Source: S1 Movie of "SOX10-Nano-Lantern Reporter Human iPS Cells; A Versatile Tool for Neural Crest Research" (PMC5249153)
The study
The authors use CRISPR/Cas9 to make human induced pluripotent stem (iPS) cells in which the Nano-lantern reporter (NL, a fusion of enhanced Renilla luciferase and Venus) is expressed together with SOX10, a transcription factor of early neural crest cells. They differentiate these cells towards neural crest with the TGFβ inhibitor SB431542 and the GSK3 inhibitor CHIR99021, and sort them by NL and by NGFR, a neural crest surface marker.

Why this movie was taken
It is part of the description of the sorted cells, and was used for tracking analysis. Left panel: SOX10-NL+NGFR+ cells. Right panel: SOX10-NL-NGFR- cells. Both were seeded on fibronectin-coated dishes and left for 24 h to attach before imaging. Images are phase contrast (10x objective), so no reporter signal is shown. According to the methods, frames are 10 min apart for 24 h, at 37°C and 5% CO2. No clock or scale bar is printed.

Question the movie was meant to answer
How do the cells of each sorted population move in culture, and do the two populations differ?

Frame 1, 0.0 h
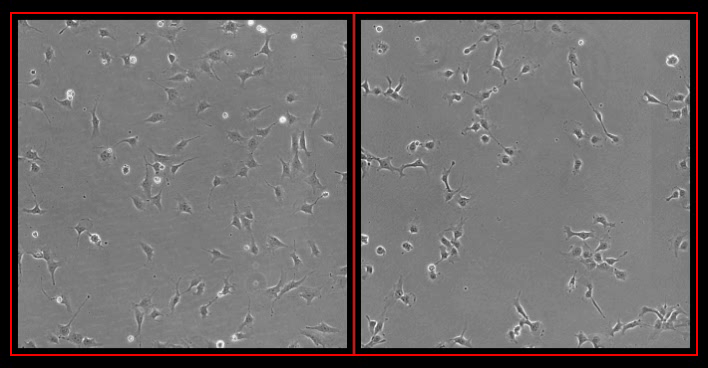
The two sorted populations descend from the same human iPS cells but differ in fate. The SOX10-NL+NGFR+ cells have the marker profile of early neural crest, whereas the SOX10-NL-NGFR- cells lack both markers and are probably a mixture of other derivatives. In embryos, neural crest cells leave the neuroectoderm by epithelial-mesenchymal transition, then crawl on matrix such as fibronectin: integrins grip it, actin polymerisation pushes out a leading edge, and myosin pulls up the rear. Contact between crest cells can also make them turn away from each other. Sparse culture on fibronectin tests how much of this motility each population has without tissue around it.

After 24 h of attachment, the SOX10-NL+NGFR+ cells already look mesenchymal. Most are flattened, spindle-shaped or multipolar, some have a long trailing-type process, and they are spread as mostly single cells, with few close groups. The double-negative cells have more compact bodies, and many sit in clusters or chains joined by thin processes, leaving large areas of fibronectin empty. This suggests stronger cell-cell adhesion or weaker spreading, though uneven seeding could contribute. Rounded, phase-bright cells in both are poorly attached, dividing or dying. Shape only hints at polarity; movement is still to be shown.

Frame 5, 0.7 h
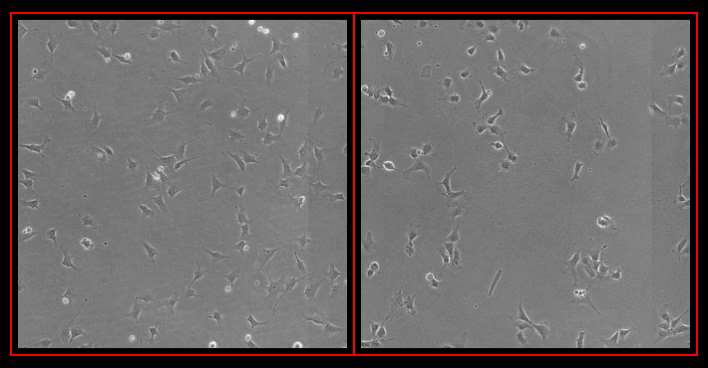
Both populations are actively crawling, but their contacts behave differently. Among the SOX10-NL+NGFR+ cells, flattened cells shift by up to about a body length in 40 min and redraw their outlines, and a row of parallel spindle cells loosens. Several phase-bright round cells nearby barely move, so stage drift does not explain this. Repeated protrusion, new grip on fibronectin and rear retraction would produce such movement.

The double-negative cells also remodel, though many stay among the same neighbours. One long bridge is lost within the first 10 min: the upper cell rounds up, while the lower cell keeps a tapering process that slowly shortens. Probably tension from actomyosin broke a weak contact, and the upper cell then lost much of its grip. The left-edge chain also breaks up, so the strong adhesion suggested earlier does not hold for every linked cell. A nearby cell keeps extending and withdrawing protrusions with little net travel. This interval is too short to rank speeds.

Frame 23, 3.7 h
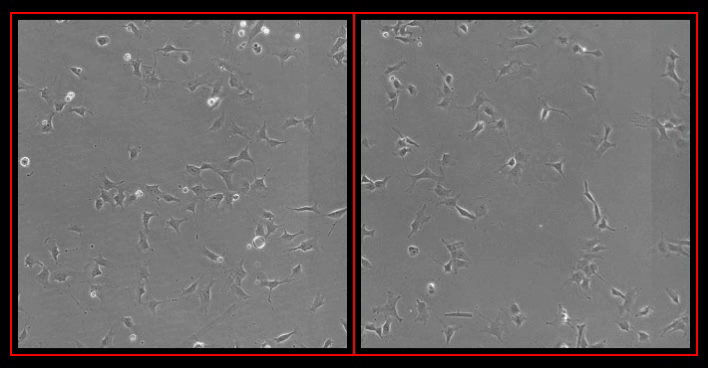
The SOX10-NL+NGFR+ cells now show sustained crawling: their layout is largely redrawn over 3 h, while some phase-bright round cells stay in place. One spindle cell advances steadily about three body lengths toward the central group, drawing out a long thin tail. It has probably kept one protrusive front, usually maintained by Rac-driven actin, while its rear releases fibronectin more slowly. A few central cells touch for over an hour and end in a loose chain, so contact does not always repel them, and the clean contrast in contact behaviour I drew at 0.7 h was too strong.

Many double-negative cells become more stretched, so their earlier compactness was partly transient. One phase-bright body gives way to two compact cells by 2.2 h, which have elongated by 2.7 h and stay close together. It may have divided, or been two clumped cells, but it was not dying. Several clusters persist beside empty fibronectin, although individuals do travel. Double-negative cell bodies already move less: the SOX10-NL+NGFR+ cells shift on average about 1.6 times as far per 10 min, so slower crawling as well as linking limits their dispersal.

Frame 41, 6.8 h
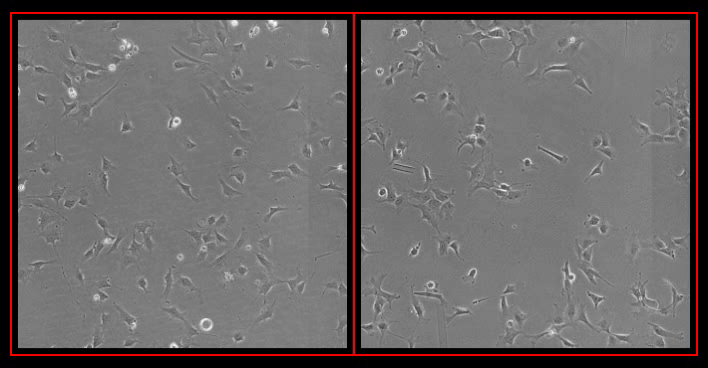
The SOX10-NL+NGFR+ cells are dispersing into free fibronectin. Single cells leave the central band and neighbouring areas and are scattered through the formerly sparse space above it by 6.8 h. Brief pairings form and separate, so contact seldom holds a cell. From about 5.2 h, one cell advances while its tail stretches to several body lengths; its front probably keeps polymerising actin while old rear adhesions release late. A phase-bright body travels with a flattened cell beneath it, then reverses, so it is probably carried; not every bright body is stationary. A few cells turn round and two-lobed, then lose their brightness within about 30 min, probably divisions.

The double-negative cells also travel and reshape, but many gather: a group enlarges on the left, another at the right edge, and a linked chain forms at the top. A central gap stays largely empty, and a tight group of three cells beside it hardly moves. Double-negative cell bodies cover only about half the distance per 10 min that the other population does. Slower crawling therefore accompanies the clustering; cell-cell links may hold the cells back, or weaker protrusion may keep them near their neighbours.

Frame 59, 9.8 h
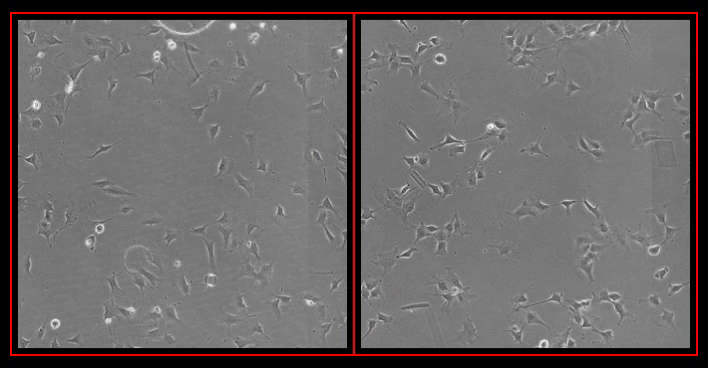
The SOX10-NL+NGFR+ cells keep crawling, but without a shared direction: scattered cells cross the open left-centre while others regroup below. The long-tailed cell from 6.8 h appears to switch polarity. By 7.8 h it has processes at both ends, and by 9.8 h its broad end lies where the old tail pointed. Old rear adhesions probably held, and actin growth took over there. One neighbour divides: a compact cell is round and phase-bright at 7.8 h, and two small cells joined by a thread, probably the cytokinetic bridge, lie there at 8.3 h. Two slender cells stay side by side from 8.8 to 9.8 h, so contact does not always repel.

The double-negative cells are not confined either. Several line up between 8.8 and 9.8 h into a loose chain across the central gap, so its emptiness was temporary. The right-edge group loosens, the top cluster compacts, and a tight trio hardly moves for 3 h. One cell is round at 9.1 h and two-lobed at 9.3 h, probably dividing. These cells thus travel, slowly and often linked, so cohesion rather than immobility sets them apart.

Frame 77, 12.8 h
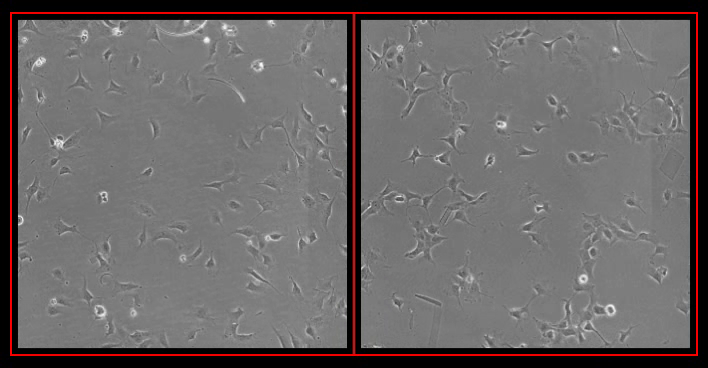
The SOX10-NL+NGFR+ cells keep crawling singly and dividing as they go. In the open area, a cell that is flattened at 10.6 h is a bright sphere at 10.8 h, two-lobed at 11.2 h and two flattened cells by 11.3 h. Mitotic rounding and respreading together therefore take about 40 min. At 11.5 h the daughters lie apart, joined only by a thin thread, probably the cytokinetic bridge, and by 11.7 h the thread is gone and each crawls alone. Another bright two-lobed body at 12.8 h, where a small pair had lain, may be a division or two cells rounding together. Beside a bright clump bearing small dark blebs, a cell crawls away between 12.2 and 12.8 h while its tether lengthens to several body lengths; its front probably advances faster than the rear contact lets go.

The double-negative chain across the gap breaks by 10.3 h, so that link was brief, but the right-edge group re-forms as a looped network. The tight trio stays together and drifts only about one body length. One round cell stays bright from 11.7 h, becomes two-lobed at 12.3 h and is elongating by 12.8 h, so these cells probably divide too. Cohesion is thus dynamic: links break and re-form.

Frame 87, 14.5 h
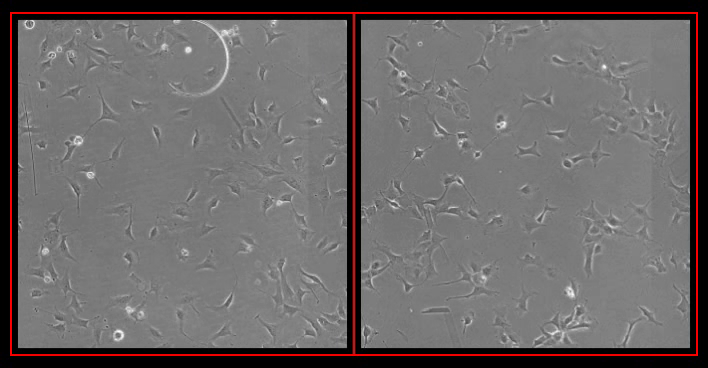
The SOX10-NL+NGFR+ cells are dividing and quickly resuming migration. One bright round cell, beside the tip of a neighbour's long tail, is smooth and two-lobed by 13.2 h and gives way by 13.4 h to two touching, flattened cells that lie apart by 13.7 h. A neighbour follows: round at 13.7 h, two-lobed at 14.0 h, two slender cells by 14.2 h. Daughters probably re-form integrin adhesions as mitotic rounding ends. The clump beside the tethered cell behaves differently. The tether comes free by 13.4 h, leaving a thin strand on the dish, but the clump stays bright and blebbed to 14.5 h, so it is probably weakly attached or dying, not mitotic. The two-lobed body in the open area also stays at least partly bright and drifts slowly, making a normal division there less likely.

The double-negative cells divide too: one round cell is two-lobed by 13.2 h and respread by 13.5 h. At 13.0 h the two-lobed cell of 12.3 h has become two cells joined end to end, and by 13.5 h they point into the left-hand group. Another cell stays round until 14.2 h, perhaps delayed or dying. The tight trio stretches into a row but stays linked, while the right-edge loop opens and the bottom cluster tightens, then partly loosens. Cohesion and slower travel, not lack of proliferation, separate the populations.

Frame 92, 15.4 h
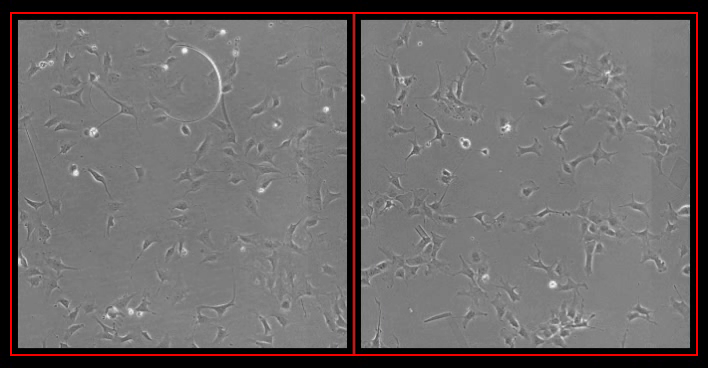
The SOX10-NL+NGFR+ cells are still crawling singly, and one contact now appears to carry force. A star-shaped cell linked by a thin process to a bright, rounded cell advances about a body length; the bright cell follows and the link stays about the same length. Traction at the leader's front is probably towing a weakly attached partner, though the bright cell could also be crawling. Another bright body drifts the opposite way, so stage drift is not the cause. A spindle cell passes close beside that body by 15.0 h, then leaves it behind, another brief contact. Near the bottom, a round cell becomes two-lobed at 15.0 h and loses its brightness by 15.2 h, probably a division.

The double-negative cells show a clear division: a flattened cell rounds up at 14.7 h, elongates at 15.0 h, is two joined cells at 15.2 h and two spread cells at 15.4 h. Mitosis thus interrupts spreading for under an hour here too. One linked pair separates, another stays joined, and a loose chain reaches across the central gap again, supporting dynamic cohesion.

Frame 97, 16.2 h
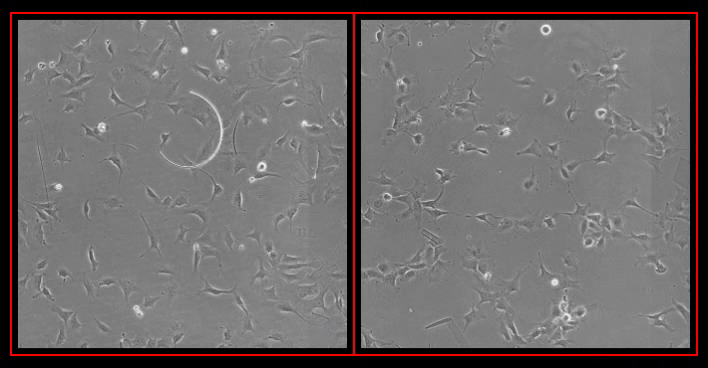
Both populations keep dividing while they move. Among the SOX10-NL+NGFR+ cells, one near the left edge is round at 15.5 h, two-lobed at 15.9 h and no longer bright at 16.1 h, probably because its daughters have respread on fibronectin. A second goes through the same change lower on the right. Another rounds up at 15.9 h and stays round to 16.2 h, probably in mitosis. Other cells keep crawling singly in different directions.

Among the double-negative cells, a round one becomes two-lobed at 15.7 h, and its flattening products line up with a neighbour by 16.1 h, so division can add cells to a chain. The chain across the central gap now reaches from the left group to the right group through long, thin processes. Just below the right group, an elongated cell loses its stretched shape as that group compacts, probably through actomyosin contraction. This again supports dynamic cohesion rather than immobility.

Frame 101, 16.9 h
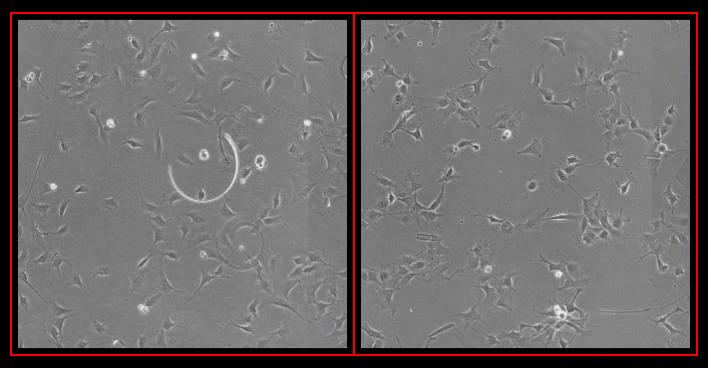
Both populations keep dividing without losing their different ways of organising. Among the SOX10-NL+NGFR+ cells, the one that rounded at 15.9 h stays round to 16.6 h and is two-lobed at 16.7 h, which strengthens the case that it was in mitosis. It is still bright at 16.9 h, so its daughters have not yet respread. A second bright round cell, present from 16.4 h, turns irregular without flattening; it may be dividing, blebbing or poorly attached. A nearby long-tailed cell becomes compact within about 10 min, probably because its rear adhesions released and actomyosin reeled the tail in, much faster than tails lengthen.

Among the double-negative cells, two round cells become two-lobed around 16.4 h, and flattened cells occupy their places by 16.9 h. The central chain loses its link to the left group, while an elongated cell still joins the right group. The bottom cluster tightens into a star with radiating cells, so breakage and compaction continue side by side.

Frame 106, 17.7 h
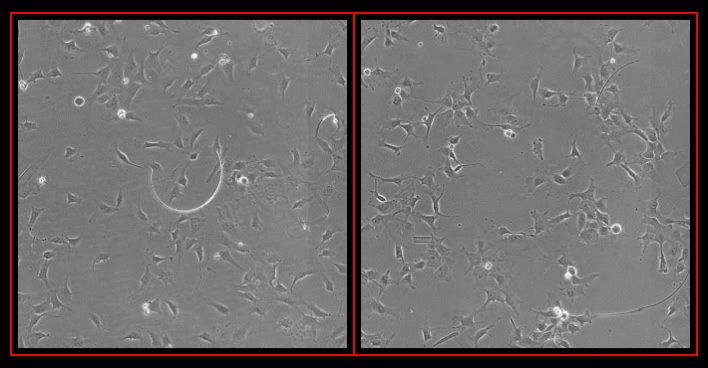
The SOX10-NL+NGFR+ cells complete two divisions and go straight back to crawling. The cell that was two-lobed at 16.7 h starts to flatten by 17.1 h, and slender cells lie apart there by 17.4 h. The irregular round cell first seen at 16.4 h divides as well: it is two small, dark bodies at 17.2 h and gives way to slender cells by 17.4 h, so its uneven outline did not mean failed mitosis. Daughters probably regain fibronectin grip within minutes of leaving mitosis. Close by, a different cell rounds up at 17.2 h and turns irregular by 17.7 h without separating into two; it may be blebbing or weakly attached.

Among the double-negative cells, one at the right edge is round at 17.2 h, two-lobed at 17.4 h and flattened by 17.6 h, probably dividing. A single triangular cell in the open centre behaves differently: between 17.4 and 17.6 h it collapses into a compact, rough-surfaced body and stays so. Strong cortical contraction with blebbing, perhaps early apoptosis, could explain this, though mitotic entry remains possible. The central chain thins and the bottom star loosens, so these cell links remain temporary.

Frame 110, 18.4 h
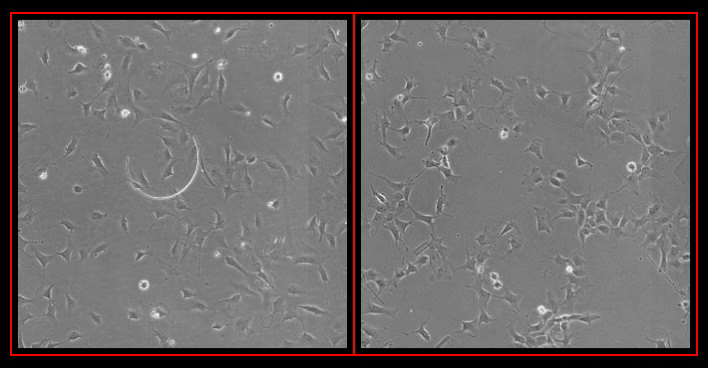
Both populations keep dividing, and rounding up need not mean mitosis or death. The double-negative triangular cell that collapsed by 17.6 h regains corners by 17.9 h and is flat again by 18.1 h, with no second cell beside it. My suggestion of early apoptosis or mitotic entry now looks wrong; probably its cortex contracted briefly and blebbed, then it rebuilt fibronectin adhesions. Other double-negative cells do divide: one is flat at 18.1 h, round at 18.3 h and two-lobed at 18.4 h, and the round cell beside the right group gives way to flattened cells by 18.3 h.

Among the SOX10-NL+NGFR+ cells, one spindle cell rounds up within about 10 min after 18.1 h, probably entering mitosis, while an older round cell is replaced by flattened ones by 18.3 h. The irregular bright body shifts by roughly a body length or two, perhaps crawling or carried by a neighbour. The double-negative bottom star opens into a row, so its links still rearrange.

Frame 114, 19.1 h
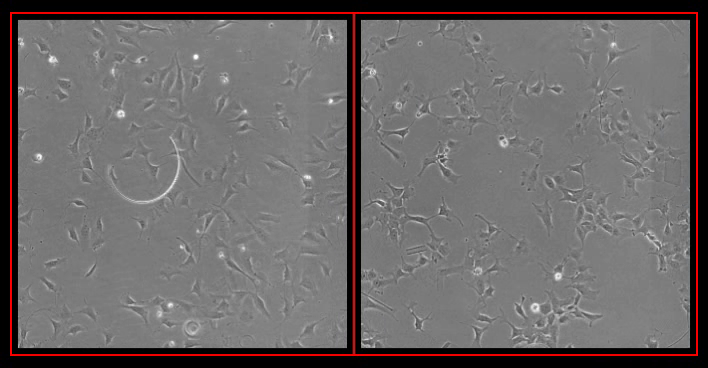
The SOX10-NL+NGFR+ cells keep alternating between crawling and mitosis, and their contacts stay loose. A round cell is two-lobed at 18.6 h; by 19.1 h it is no longer bright and two flattened cells lie nearby, probably its daughters. A spindle cell's tail lengthens to 18.8 h, then is mostly gone by 19.1 h, again fitting slow stretching followed by quick rear release. A triangular cell becomes long and narrow beside similar neighbours; this could be shared alignment or chance crowding. The irregular bright body moves steadily about two body lengths in one direction, so it is probably crawling or being pulled, not drifting. A spindle cell touches it at 19.1 h.

Among the double-negative cells, a round one near the right edge turns irregular at 18.8 h and flattens by 18.9 h, probably dividing. Two others stay round throughout, so they may be delayed in mitosis or poorly attached. The tight upper-right cluster loosens, while the right group stays linked beside empty fibronectin.

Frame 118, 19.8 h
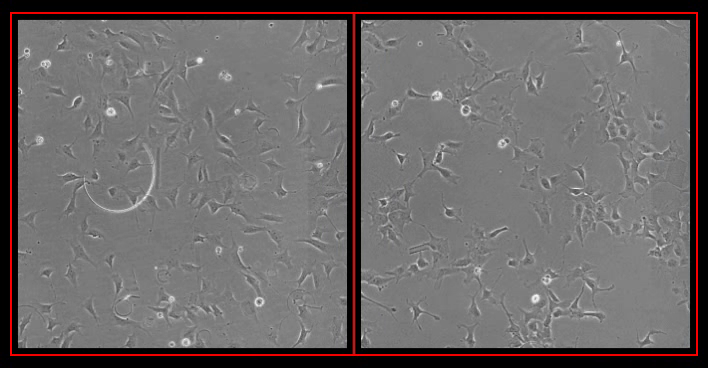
The SOX10-NL+NGFR+ cells keep pairing loosely, stretching and dividing. Near the lower edge, a triangular cell draws out a long tail by 19.4 h and loses most of it by 19.8 h while touching the same neighbour, again a slow stretch followed by quick rear release. Two slender cells come together and lie in parallel by 19.6 h. A spindle cell is round 10 min later at 19.6 h, probably entering mitosis. By 19.8 h two cells stretch outward from the tip of a stray curved fibre, but the fibre slides steadily past cells throughout this interval. It is probably drifting in the medium, so the contact need not mean that they pull on it.

Among the double-negative cells, one of the persistently round cells becomes lobed at 19.6 h, favouring delayed division over poor attachment, though blebbing is possible; the other stays round. A new bright body is many-lobed from 19.3 h, more like blebbing than cytokinesis. Its neighbour rounds by 19.6 h, probably for mitosis. The right group remains linked.

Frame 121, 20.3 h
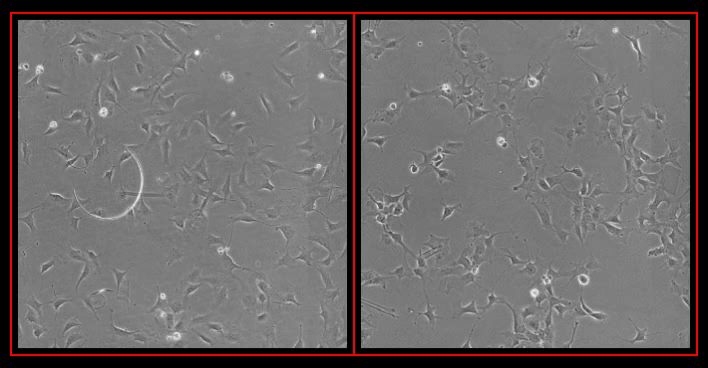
The SOX10-NL+NGFR+ cells keep dividing and crawling while loose debris moves over them. The spindle cell that rounded at 19.6 h is two-lobed at 20.1 h and two flattened cells by 20.3 h, supporting mitosis; the whole sequence takes about 40 min. Of the two cells at the curved fibre's tip, one has left by 19.9 h and respreads nearby, as easily as after a brief contact with another cell. The fibre continues its slide for about 20 min and then slows, while a bright body close by moves the opposite way with the flattened cell beneath it, probably carried as that cell crawls. A straight rod beside the fibre swings by nearly a right angle with ruffled cells near both ends by 20.3 h. Cells could be turning it, but fluid motion would do the same, so it is not evidence of traction.

Among the double-negative cells, one compacts by 20.1 h, then regains corners as a single cell, another reversible contraction without division. Others newly round up, perhaps for mitosis, while the right-hand group stays linked.

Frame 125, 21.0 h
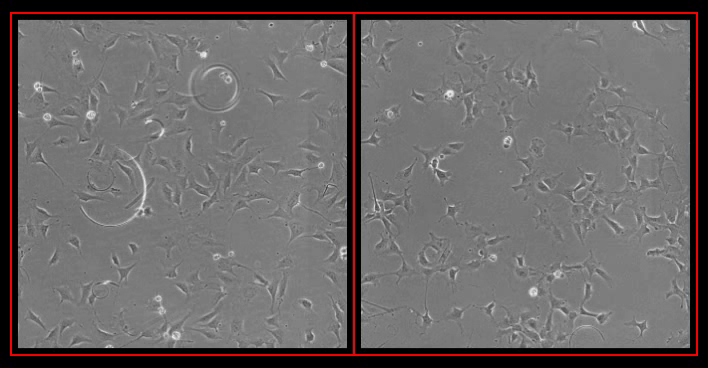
The SOX10-NL+NGFR+ cells keep dividing and crawling, even beside the stray fibre. A cell at its outer edge is flattened at 20.5 h, a smooth bright sphere at 20.6 and 20.8 h, and two small, darker bodies side by side at 21.0 h. These are probably daughters just leaving mitosis, after roughly half an hour of rounding.

The rod keeps swinging steadily, by about 50°, although the ruffled cells at its ends have gone by 20.6 h. Passive turning in moving medium is therefore the simpler explanation. A small curled fibre shifts with cells along its rim, but new curled debris appears abruptly at 21.0 h, so such objects are probably carried by the fluid and say little about how hard the cells pull.

Among the double-negative cells, several round ones give way to flattened cells, probably completing division. The compact left group fans out into a star but stays linked, showing again that cohesion permits rearrangement.

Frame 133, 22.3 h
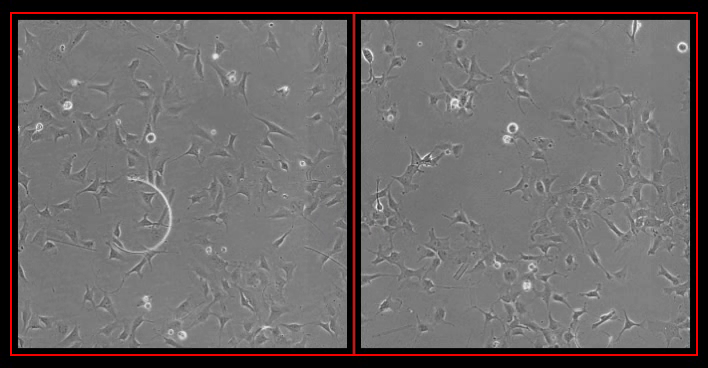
The SOX10-NL+NGFR+ cells keep dividing and crawling singly through the loosely populated area. One cell is a smooth sphere at 21.3 h, two-lobed at 21.5 h and has given way to flattened cells by 21.6 h, probably daughters rebuilding integrin adhesions within about 10 min. Another cell is a smooth sphere by 22.1 h and still round at 22.3 h, probably in mitosis. A bright cell near the large fibre travels the opposite way to it, so each moves on its own: the cell by crawling or being carried, the fibre and its rod probably by passive drift. The small curled fibre disappears by 22.1 h and other loops come and go, which fits debris moving in the medium.

Among the double-negative cells, one is round at 21.5 h, two-lobed at 21.6 h and less bright by 21.8 h, probably dividing. A small group contracts into a bright, lobed cluster at 21.5 h, then opens into a chain by 22.1 h. Its links survive reversible contraction, supporting dynamic cohesion.

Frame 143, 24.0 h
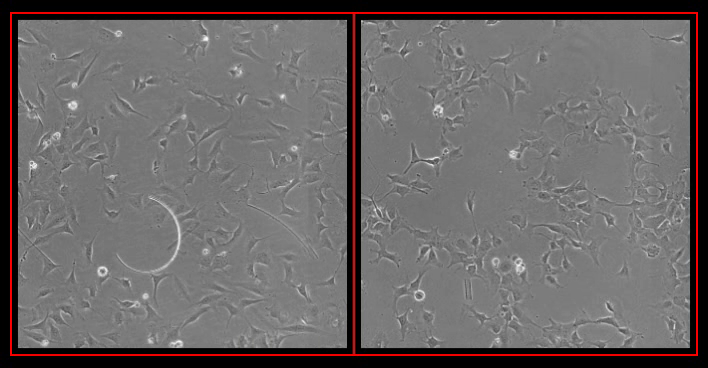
Both populations end the day still dividing and crawling; they differ in how they organise and in how far they move. Among the SOX10-NL+NGFR+ cells, the sphere from 22.1 h has given way to small, flattened cells by 22.6 h, supporting mitosis. Another is round at 23.2 h, two-lobed at 23.5 h and flattened by 23.7 h, and a cell below the large fibre rounds up by 24.0 h. Most cells remain single and spread out, though some crowd near the left edge. The fibre and rods shift in different directions with little cell contact at the fibre's tips, which fits passive drift.

A double-negative cell in the gap is round at 22.8 h and two joined cells by 23.2 h. The pair stretches into a line, and by 24.0 h a long, thin process from one cell reaches the group below, so division can seed new links. The right group stays networked beside empty fibronectin. In these last hours the SOX10-NL+NGFR+ cells still shift about twice as far per 10 min, so the double-negative cells combine dynamic cohesion with slower crawling, without being immobile.

